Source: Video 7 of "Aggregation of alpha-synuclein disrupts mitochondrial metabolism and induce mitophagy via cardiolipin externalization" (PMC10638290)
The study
The authors use a light-controlled tool, LIPA, to cluster alpha-synuclein, a protein that accumulates in Parkinson's disease, and ask what this does to mitochondria. In LIPA-α-syn, alpha-synuclein is fused to the red fluorescent protein mCherry and to a plant photoreceptor (CRYolig2) that clusters under blue light.

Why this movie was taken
It is one of a series of live recordings of HEK cells with LIPA-α-syn, or a control lacking alpha-synuclein, after different lengths of blue-light stimulation. These cells stably express LIPA-α-syn and were stimulated for 3 h. Red is mCherry, so it shows the LIPA-α-syn protein; the paper calls its visible clusters aggregates. Green is mitoGFP, a GFP targeted to mitochondria. Single panel, confocal; a 2 µm stack was imaged about every 2 s, and the printed clock runs from 0 to 237.5 s over 96 frames (about 2.5 s apart). Scale bar 10 µm. White arrows were added by the authors to mark places of interest.

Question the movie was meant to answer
How are the red clusters and the green mitochondria positioned relative to each other over a few minutes, and does this change?

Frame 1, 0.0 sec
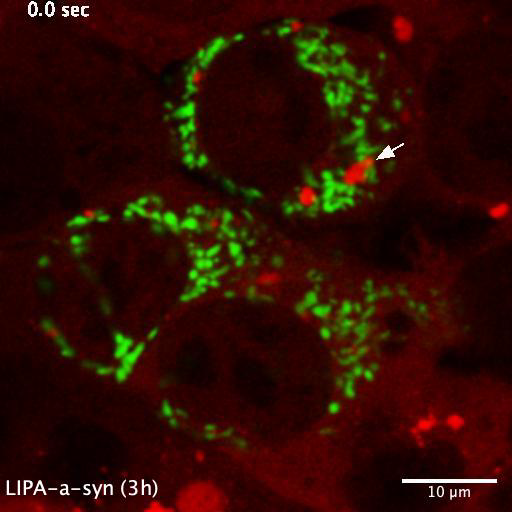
HEK cells here carry two interacting systems. Their mitochondria, marked by mitoGFP, normally form a mobile network that divides, fuses and moves along the cytoskeleton. LIPA-α-syn is a cytosolic protein until blue light makes its CRYolig2 part self-associate, gathering many α-synuclein copies together. In other work, α-synuclein deposits cluster on mitochondrial membranes that expose the acidic lipid cardiolipin [PMC5827019], so a cluster might tether to mitochondria, perhaps through many weak contacts. The movie tests whether clusters and mitochondria stay together, move together or merely pass.

After 3 h of stimulation, clustering is already well established: compact mCherry bodies about 1.5–3.5 µm long, and a few larger, stand out against a diffuse pool of unclustered or finely clustered protein. In the three mitoGFP-positive cells, mitochondria crowd around the large nuclei as short rods and dots. The authors' control without α-synuclein and their unstimulated cells show mitochondria of similar length, so shortness here is no sign of an α-synuclein effect. In the upper cell, the elongated cluster meets a mitochondrion at its arrowed outer end, where mitoGFP overlaps it, and the rounder cluster overlaps a small mitoGFP patch on the side facing the mitochondrial group between them. Such closeness could mean binding or just shared, crowded cytoplasm, and overlap within a 2 µm stack does not prove contact. Neighbours without visible mitoGFP also hold clusters, so their mitochondrial associations cannot be judged.

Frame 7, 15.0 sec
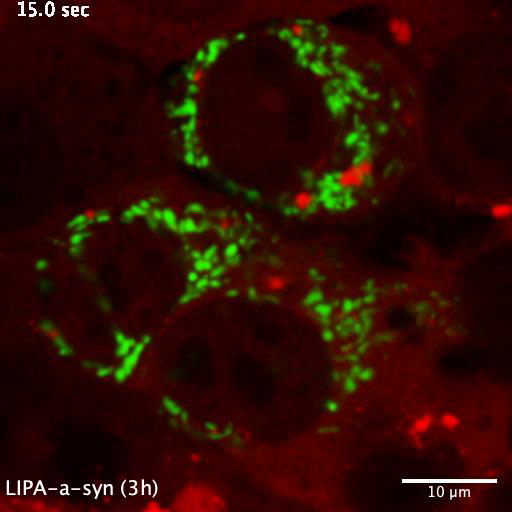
Over these 15 s the upper cell's two large LIPA-α-syn clusters stay among mitochondria but do not keep the overlaps they started with. The elongated body loses most of the mitoGFP signal from its outer end within about 10 s, although a mitochondrion still borders it, and the patch on the rounder cluster, which the authors' arrow marks next, shrinks to a trace. Each cluster shifts only about half a micrometre, while the mitochondria between them rearrange and pack a little more tightly without dispersing. That is far slower than sustained motor transport, typically several tenths of a micrometre per second or more, so both are probably confined, whether by adhesion, cytoskeletal caging or crowding.

Confinement does not seem to need dense mitochondria: the cluster between the two lower cells, with few mitochondria around it, moves about 1 µm and looks rounder, yet clusters in neighbours without visible mitoGFP shift only slightly too. Mitochondria remain mobile, with rods in the lower right cell changing arrangement while those at the left cell's lower edge barely move. Persistent proximity is therefore shown, but neither a fixed contact nor joint movement as one unit.

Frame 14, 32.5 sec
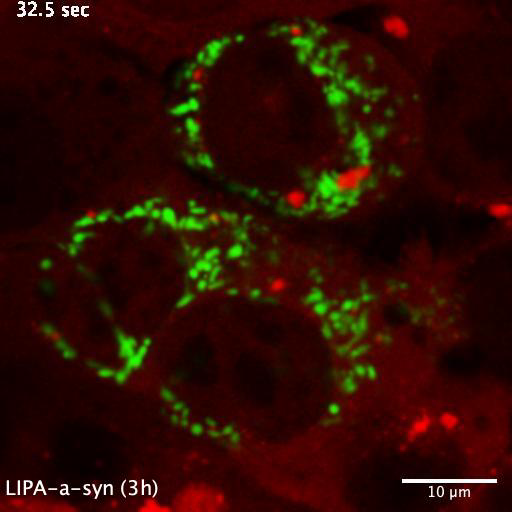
LIPA-α-syn clusters keep moving at different rates, so closeness to mitochondria does not lock them into one rigid unit. In the upper cell the rounder cluster moves about 0.8 µm along the cell and the elongated one about 0.4 µm partly the same way, so their spacing grows by only about 0.2 µm while the mitochondria between them keep shuffling in the same space. That suits a loose, deformable association or simple caging in crowded cytoplasm better than a stiff bond. MitoGFP also overlaps part of the elongated cluster at about 17–25 s and then thins again, so this overlap is brief.

In the left cell, a small cluster near its upper edge seems to step about 1 µm between 17.5 and 20 s, although one spot fading as another brightens would look the same. It then stays put, and mitoGFP overlaps it strongly from about 27 s. That could be displacement followed by capture at a mitochondrion, or a mitochondrion sliding above or below it.

Mitochondria far from large clusters also rearrange: a row along the upper cell's nuclear rim opens into separate pieces by 25 s, through separation, fission or a shift in depth. Mitochondrial motion therefore continues across these cells.

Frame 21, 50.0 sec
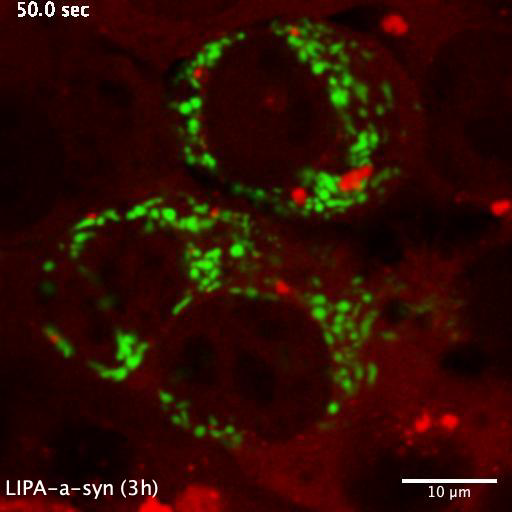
The LIPA-α-syn clusters remain confined, but the mitochondria touching them change, which points to loose association rather than a fixed bond. In the upper cell, the rounder cluster's outward drift has stopped and partly reversed. It shifts about 0.5 µm and the elongated one about 0.3 µm in roughly the same direction, nearly keeping their spacing, while the mitochondria between them open into distinct dots and short rods. Shared movement of the surrounding cytoplasm would explain this as well as mitochondrial tethering.

The small cluster at the left cell's upper edge loses more than half of its mitoGFP signal by about 37 s and then regains part of it, while staying within about 0.7 µm. Overlap that comes and goes weakens the earlier capture idea and favours a mitochondrion passing above or below it. The cluster between the lower cells instead creeps about 0.6 µm to the end of a row of mitochondria on the nuclear rim, too slowly for sustained motor transport.

Along the upper cell's far rim, a rod becomes two dots, by fission, separation or tilting, with only a small cluster nearby.

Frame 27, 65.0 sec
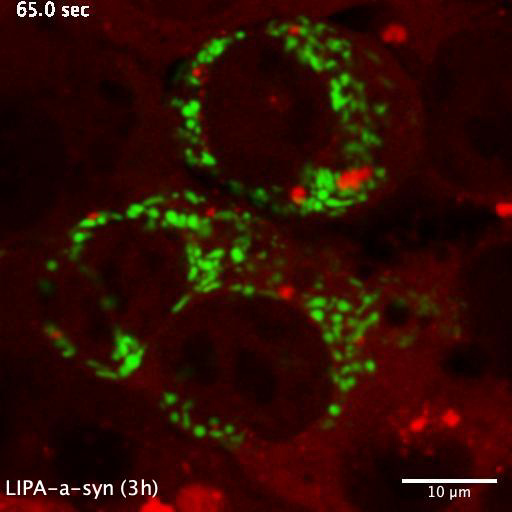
The mitochondria around the elongated LIPA-α-syn cluster in the upper cell turn over while the cluster itself hardly moves, so its confinement does not depend on one fixed set of partners. The bright mitochondrial group between it and the nuclear flank thins and dims from about 57 s, by dispersing or leaving the imaged depth, and a short rod beyond its outer end gives way to a dot abutting it. The mitochondria between it and the rounder cluster keep their place, so some contacts could still hold.

The cluster between the lower cells stretches within 2.5 s, then becomes compact and round by 57 s, ending about 0.7 µm along the nuclear rim. Such quick change probably reflects tumbling or a jerk during scanning, not growth.

At the left cell's outer edge, a small cluster still overlaps the same mitochondrial rod, a better candidate for attachment, though neither has moved far enough to test it.

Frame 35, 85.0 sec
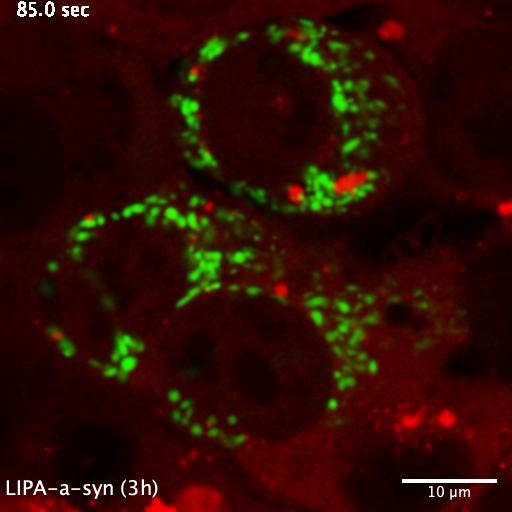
The rounder LIPA-α-syn cluster in the upper cell now looks like the best candidate for a lasting mitochondrial contact. A small mitoGFP patch overlaps the same side of it throughout, covering roughly a fifth of the cluster. The cluster itself moves only about 0.2 µm, however, while the elongated one moves about 0.55 µm, mostly away from the nucleus, so the two are not carried as one unit. With so little movement, tethering of the patch cannot be separated from shared caging.

Under the elongated cluster, the long mitochondrial rods give way to shorter pieces and dots, by fission, tilting or reshuffling. Above it, a dim mitochondrion sharpens into a bright oval by about 72 s and stays, so the thinning noted earlier was probably at least partly movement out of the imaged depth.

The cluster between the lower cells creeps about 0.6 µm along the nuclear rim, narrowing the gap to a mitochondrion that seems to move the opposite way. These two are therefore probably moving independently rather than as a tethered pair.

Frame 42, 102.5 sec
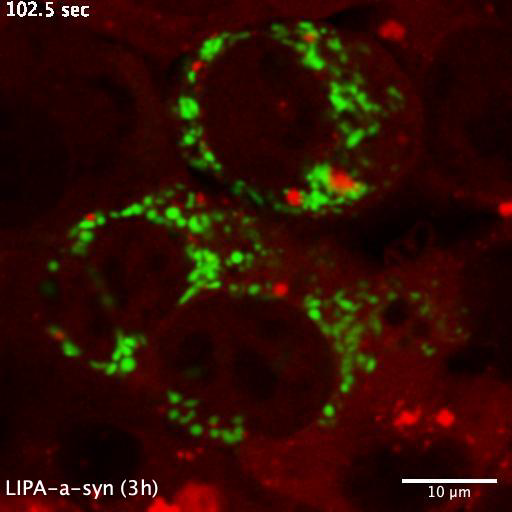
The large elongated LIPA-α-syn cluster in the upper cell now turns within its mitochondrial pocket, showing that it is held in place but not rigidly. It keeps its orientation until about 90 s, then swings its outer end away from the nucleus, turning roughly 40° by 102.5 s and looking shorter and more diffuse as its centre shifts about 0.8 µm toward the rounder cluster. This suggests a body rolling or tilting partly out of the imaged depth, not dissolving. The mitochondria beneath rearrange with it, and from about 95 s mitoGFP overlaps its outer end. Either could push the other, or moving cytoplasm could carry both.

The rounder cluster moves only about 0.4 µm, and its overlapping mitoGFP patch becomes less distinct without disappearing, so a lasting attachment there remains possible. Between the upper and left cells, a small cluster moves about 1 µm after 97.5 s without a clear mitochondrial companion. Elsewhere, a mitochondrial rod in the left cell becomes a bright dot, by rounding up or tilting, with no large cluster beside it.

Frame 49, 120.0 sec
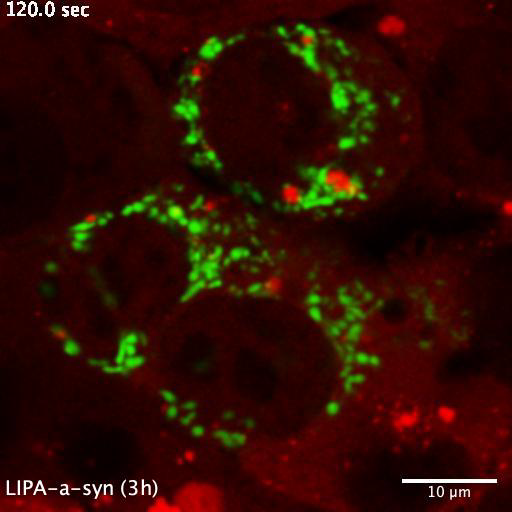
The LIPA-α-syn cluster between the lower cells meets the mitochondrial row it was creeping toward. It moves about 0.9 µm, a thin mitochondrial extension reaches it by about 110 s, and after 115 s the cluster blurs and dims while mitoGFP begins to overlap its edge. Most likely it is tilting or sliding above or below the mitochondrion rather than dissolving, so this may be a contact forming or simply a crossing.

In the upper cell, the elongated cluster becomes sharper again, supporting earlier movement in depth. It stays in its pocket with mitoGFP over its outer end, and the mitochondria between it and the rounder cluster resolve into a longer rod by about 115 s, through alignment, tilting or fusion.

Between the upper and left cells, the small cluster reverses and returns about 1.3 µm, and a short mitochondrion beside it shifts the same way by slightly less. It may therefore have a companion, although shared cytoplasmic movement could carry both.

Small mCherry puncta have meanwhile become more numerous, about 50 bright ones across the field against about 30 at the start, mostly in the upper cell and the lower right neighbour. LIPA-α-syn is probably still clustering, though a small focus change could reveal some of them.

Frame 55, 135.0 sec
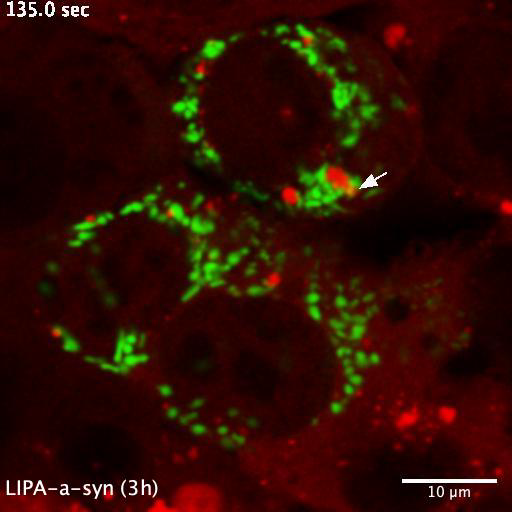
Two LIPA-α-syn clusters now keep a mitochondrial contact zone while they move or turn. The elongated one in the upper cell has mitoGFP over its outer end, where the authors' arrow reappears, in every frame from 120 to 135 s, narrowing to a tip as the body turns slightly and shifts about 0.2 µm. Beneath it, the longer rod gives way by about 127 s to a mesh of short pieces, through reshuffling, tilting or fission. Several weak contacts could hold the cluster, but a crowded pocket with a mitochondrion above or below its tip would also fit.

The cluster between the lower cells sharpens again and moves about 0.5 µm away from the nuclear rim, yet a small mitoGFP patch keeps overlapping its edge. Cluster and patch moving together make a short-lived attachment more plausible than a simple crossing.

At the left cell's outer edge, a small cluster that sat in line with a mitochondrial rod rounds up by 135 s as mitoGFP comes to cover about half of it, while the rest of the rod has become a bright body linked to it by a thin arm. Along the lower cell's rim, rods also become dots away from large clusters, so such rearrangement need not require one nearby.

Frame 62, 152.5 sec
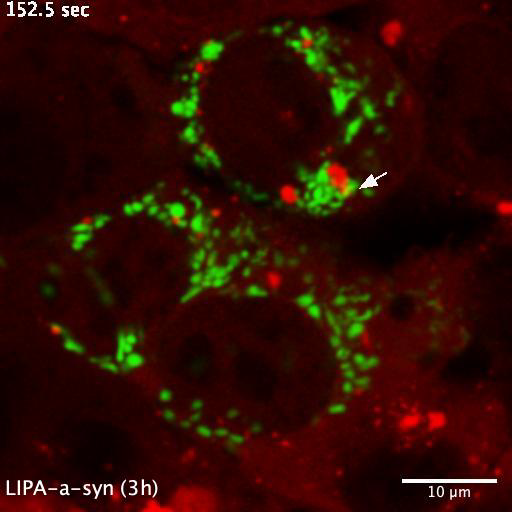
The elongated LIPA-α-syn cluster in the upper cell stays in its mitochondrial pocket but keeps turning, by a further 20° or so, while its centre shifts about 0.3 µm. MitoGFP still overlaps its outer end at the arrow, and the mitochondria beneath pack into a rounder mesh. The overlap moves slightly inward and mitoGFP becomes stronger there relative to mCherry. That keeps attachment plausible, but a mitochondrion sliding across the tip would also fit. The rounder cluster's mitoGFP patch meanwhile dwindles.

The cluster between the lower cells loses its overlapping patch by about 140 s, and a clear gap then opens between it and the mitochondrial row, although it ends almost where it began. Its contact was therefore temporary, and the cluster can stay in place without that neighbour, perhaps caged by cytoskeleton or crowding.

In the neighbour without visible mitoGFP, two large clusters draw closer, from about 4.2 to 2.7 µm apart, mostly between 140 and 147 s, without merging; unlabelled mitochondria could still be involved. In the lower right cell, several short pieces now appear as longer rods, through alignment, tilting or fusion, so the mitochondria have not become uniformly more punctate.

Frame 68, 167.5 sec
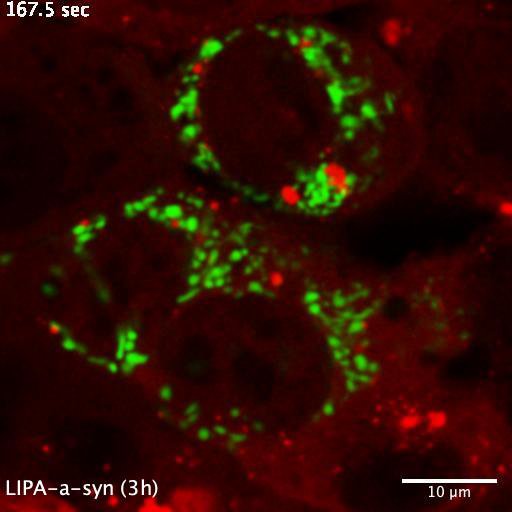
The elongated LIPA-α-syn cluster in the upper cell and its mitochondria have settled into a stable, still loosely packed arrangement. The cluster shifts no more than about 0.2 µm, and mitoGFP overlaps its outer end throughout, though the zone looks smaller by 167.5 s. The mitochondria beneath keep rearranging within the same rounded mesh, and the rounder cluster stays at its edge. Persistent contact fits weak adhesion, but with so little movement, tethering cannot be separated from caging.

The cluster between the lower cells also stays within about 0.3 µm while the mitochondria beside it loosen from a dense group of streaks into more separate dots and short rods. A thin mitochondrial extension now reaches beneath it without clear overlap. Its position therefore does not follow that group's rearrangement.

On the upper cell's flank, several micrometres from the large clusters, a rod becomes a rounder body with a smaller piece by about 165 s, through fission, rounding or tilting. The paired clusters in the unlabelled neighbour remain about 2.8 µm apart, so their earlier approach has stalled.

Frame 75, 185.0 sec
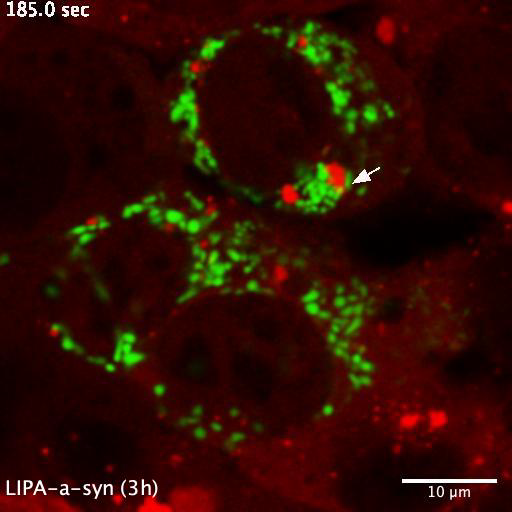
The elongated LIPA-α-syn cluster in the upper cell still sits in its mitochondrial pocket, but its contact zone keeps being remodelled. It shifts only about 0.1 µm, and a small mitoGFP patch stays over its tip throughout, facing the mesh. A mitochondrion on its outer flank, next to the arrow, narrows to a thin streak by about 180 s, while one on its nuclear-side flank becomes brighter and more distinct by about 175 s. Either mitochondria exchange contacts around a held cluster, or they simply move through a crowded pocket that cages it.

The cluster between the lower cells behaves differently. It stays put until about 175 s, then shifts about 0.7 µm away from the nuclear rim and blurs, while the thin mitochondrial extension beneath it remains. This is further evidence against capture there; the blurring probably reflects tilting or movement in depth.

Mitochondria remain dynamic elsewhere: along the upper cell's far flank, a separate dot joins its neighbours into a continuous strip, through fusion or overlap, while streaks in the lower right cell resolve into shorter pieces. Neither change involves a large cluster.

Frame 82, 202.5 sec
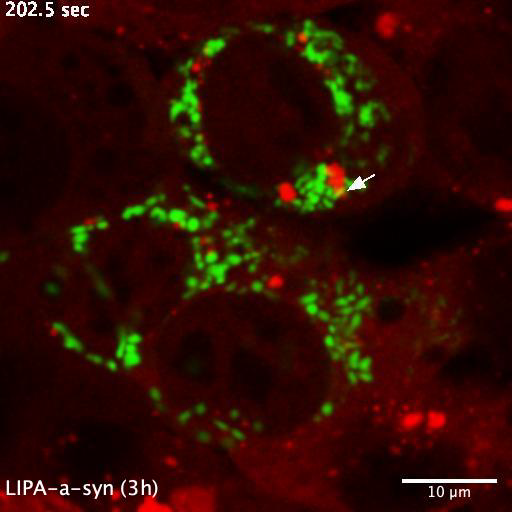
The LIPA-α-syn cluster between the lower cells makes a short excursion and comes back, as expected of a loosely held body. It is blurred at first, then by 190 s becomes compact again as it moves back toward the nuclear rim. It ends about 0.9 µm from where it started, near the thin mitochondrial extension but without clear overlap. The sharpening supports the earlier idea of tilting or movement in depth. The return means its last departure was weaker evidence against a local hold than I suggested, although caging or a flexible cytoskeletal link would explain it as well as mitochondrial adhesion.

In the upper cell, the elongated cluster stays within about 0.2 µm, and the mitoGFP patch over its outer tip lengthens by about 195 s and persists, directly marked by the arrow at 202.5 s. Tip overlap therefore varies in extent without being lost, though overlap in depth remains possible.

At the left cell's outer edge, the small cluster loses most of its mitoGFP overlap by 202.5 s while staying beside the same mitochondrial arm. Mitochondria between the two lower cells meanwhile regroup into rounder pieces, and a loop on the upper cell's flank opens into dots, through fission or tilting.

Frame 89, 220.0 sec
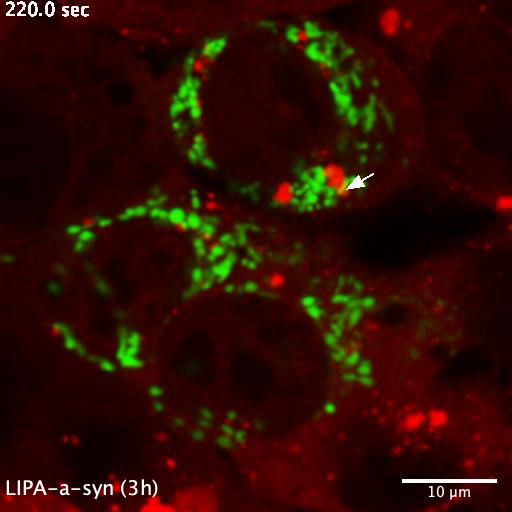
The elongated LIPA-α-syn cluster in the upper cell remains held with its mitochondrial contact zone. Its centre moves no more than about 0.2 µm, and mitoGFP overlaps its tip at the arrow in each frame. Meanwhile the rounder cluster shifts about 0.4 µm away from it, and the mitochondria between them change arrangement within the same rounded mesh. The two clusters are therefore not rigidly coupled through that mesh. Persistent overlap favours a local contact, though a mitochondrion trapped above or below the tip in a crowded pocket would look alike.

The cluster between the lower cells moves only about 0.2 µm while the nearest mitochondrial dot recedes by about 0.7 µm, so that mitochondrion is not what holds it.

Mitochondria also reorganise away from large clusters. On the upper cell's flank a rounded body becomes elongated by about 210 s and then meets its neighbour, while pieces along the left cell's upper edge form a more continuous chain. Alignment, tilting or fusion could explain both, so the mitochondria are still dynamic.

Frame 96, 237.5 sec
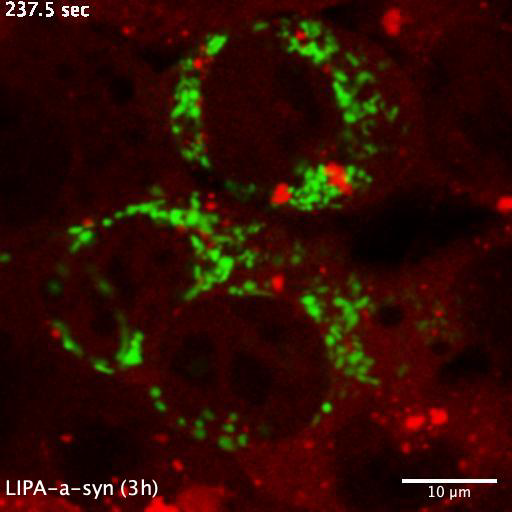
The elongated LIPA-α-syn cluster in the upper cell loses most of the mitoGFP overlap at its outer tip, although it stays in its mitochondrial pocket. Overlap is clear until about 227 s, then fades over the next few frames until mCherry dominates the tip by 235–237.5 s, while mitochondria still border the cluster. This weakens my case for one lasting attachment there: contacts may exchange, or a mitochondrion may have slid away above or below the tip. The rounder cluster shifts only about 0.3 µm and remains at the mesh's edge.

The small cluster at the left cell's outer edge also loses its overlap, by about 225 s, as the end of its mitochondrion curves around it and a narrow gap opens. It stays beside that mitochondrion, so proximity again outlasts overlap.

Over four minutes, then, several large clusters remained near mitochondria while their immediate neighbours changed. Loose, renewable adhesion would explain this, as would caging in crowded cytoplasm. Small mCherry puncta end more than twice as numerous as at the start, so clustering probably continued during imaging. Mitochondria also kept rearranging away from large clusters, and nothing here attributes the association to α-synuclein.

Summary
In these HEK cells, blue light gathers LIPA-α-syn through CRYolig2 into clusters that share crowded perinuclear cytoplasm with short, mobile mitochondria. Large clusters were already established at 0 s. In the upper cell, two of them flanked a mitochondrial group throughout. The elongated one overlapped mitoGFP at its arrowed outer end at 0 s and lost most of this within about 10 s. It began turning at about 90 s and turned by roughly 90° in all. mitoGFP covered its outer tip from about 95 s to 230 s, and was mostly lost by 237.5 s.

From first to last frame, these two clusters moved about 2.2 and 2.7 µm and the mitochondrial mesh about 1.3 µm in the same general direction, while that cell's nucleus moved less than 0.5 µm. The cluster between the lower cells met a mitochondrial row at about 110–120 s, carried a mitoGFP patch to about 135 s, separated by 140–152 s, and made a short excursion and return at about 175–202 s. A small cluster at the left cell's edge stayed beside one mitochondrion throughout while their overlap rose, fell and was lost by 225 s. Bright mCherry puncta increased from about 30 to 70. Loose adhesion and caging in crowded cytoplasm both fit the movements.

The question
The movie answers this partly. Several clusters stay beside mitochondria for four minutes, but their exact neighbours and overlap change. The upper cell shows this best: its two large clusters border the mitochondrial group throughout, while tip overlap is present at 0 s, absent at 65 s, broad at 120 s and mostly gone at 237.5 s. The cluster between the lower cells shows the looser case, with overlap at 120–135 s and a gap by 152.5 s. Association is therefore persistent locally but not fixed. Overlap in a 2 µm stack cannot prove contact. The authors' control without α-synuclein at 3 h has too few bright clusters to compare, so this movie cannot attribute the association to α-synuclein. Mitochondria in that control and in unstimulated cells are similarly short, so shortness here is no evidence of fragmentation.

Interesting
First, bright mCherry puncta more than doubled, mainly in the upper cell and the lower right neighbour, and the rounder cluster's outline grew from about 1.5 to 2.6 µm² after 50 s. The 6 h movie shows a similar rise in puncta, whereas the unstimulated cells and the 3 h control without α-synuclein show none. In earlier work, pulses of 488 nm light made LIPA-α-syn aggregates in greater number and volume than in the control [PMC8936469], so the light exciting mitoGFP might continue clustering in primed cells. The rise is fairly secure, the cause is not, since a focus change could contribute. Counting puncta in full volumes, with and without blue excitation, would test this.

Second, the upper cell's clusters and mitochondrial mesh drift together while the mitochondria on the opposite side of the nucleus show no matching shift. They may share a cytoskeletal cage or adhere weakly. The drift is secure, the cause is not. Microtubule or actin disruption, compared with α-synuclein lacking membrane binding, could separate these.

Third, the elongated cluster remains irregular, and paired clusters in a neighbour move apart to about 4.3 µm and then come within about 2.5 µm without merging. Solid or gel-like material could explain the persistent shape, but the pair never clearly touches, so confidence is low. Photobleaching recovery and forced contact between clusters would test it.

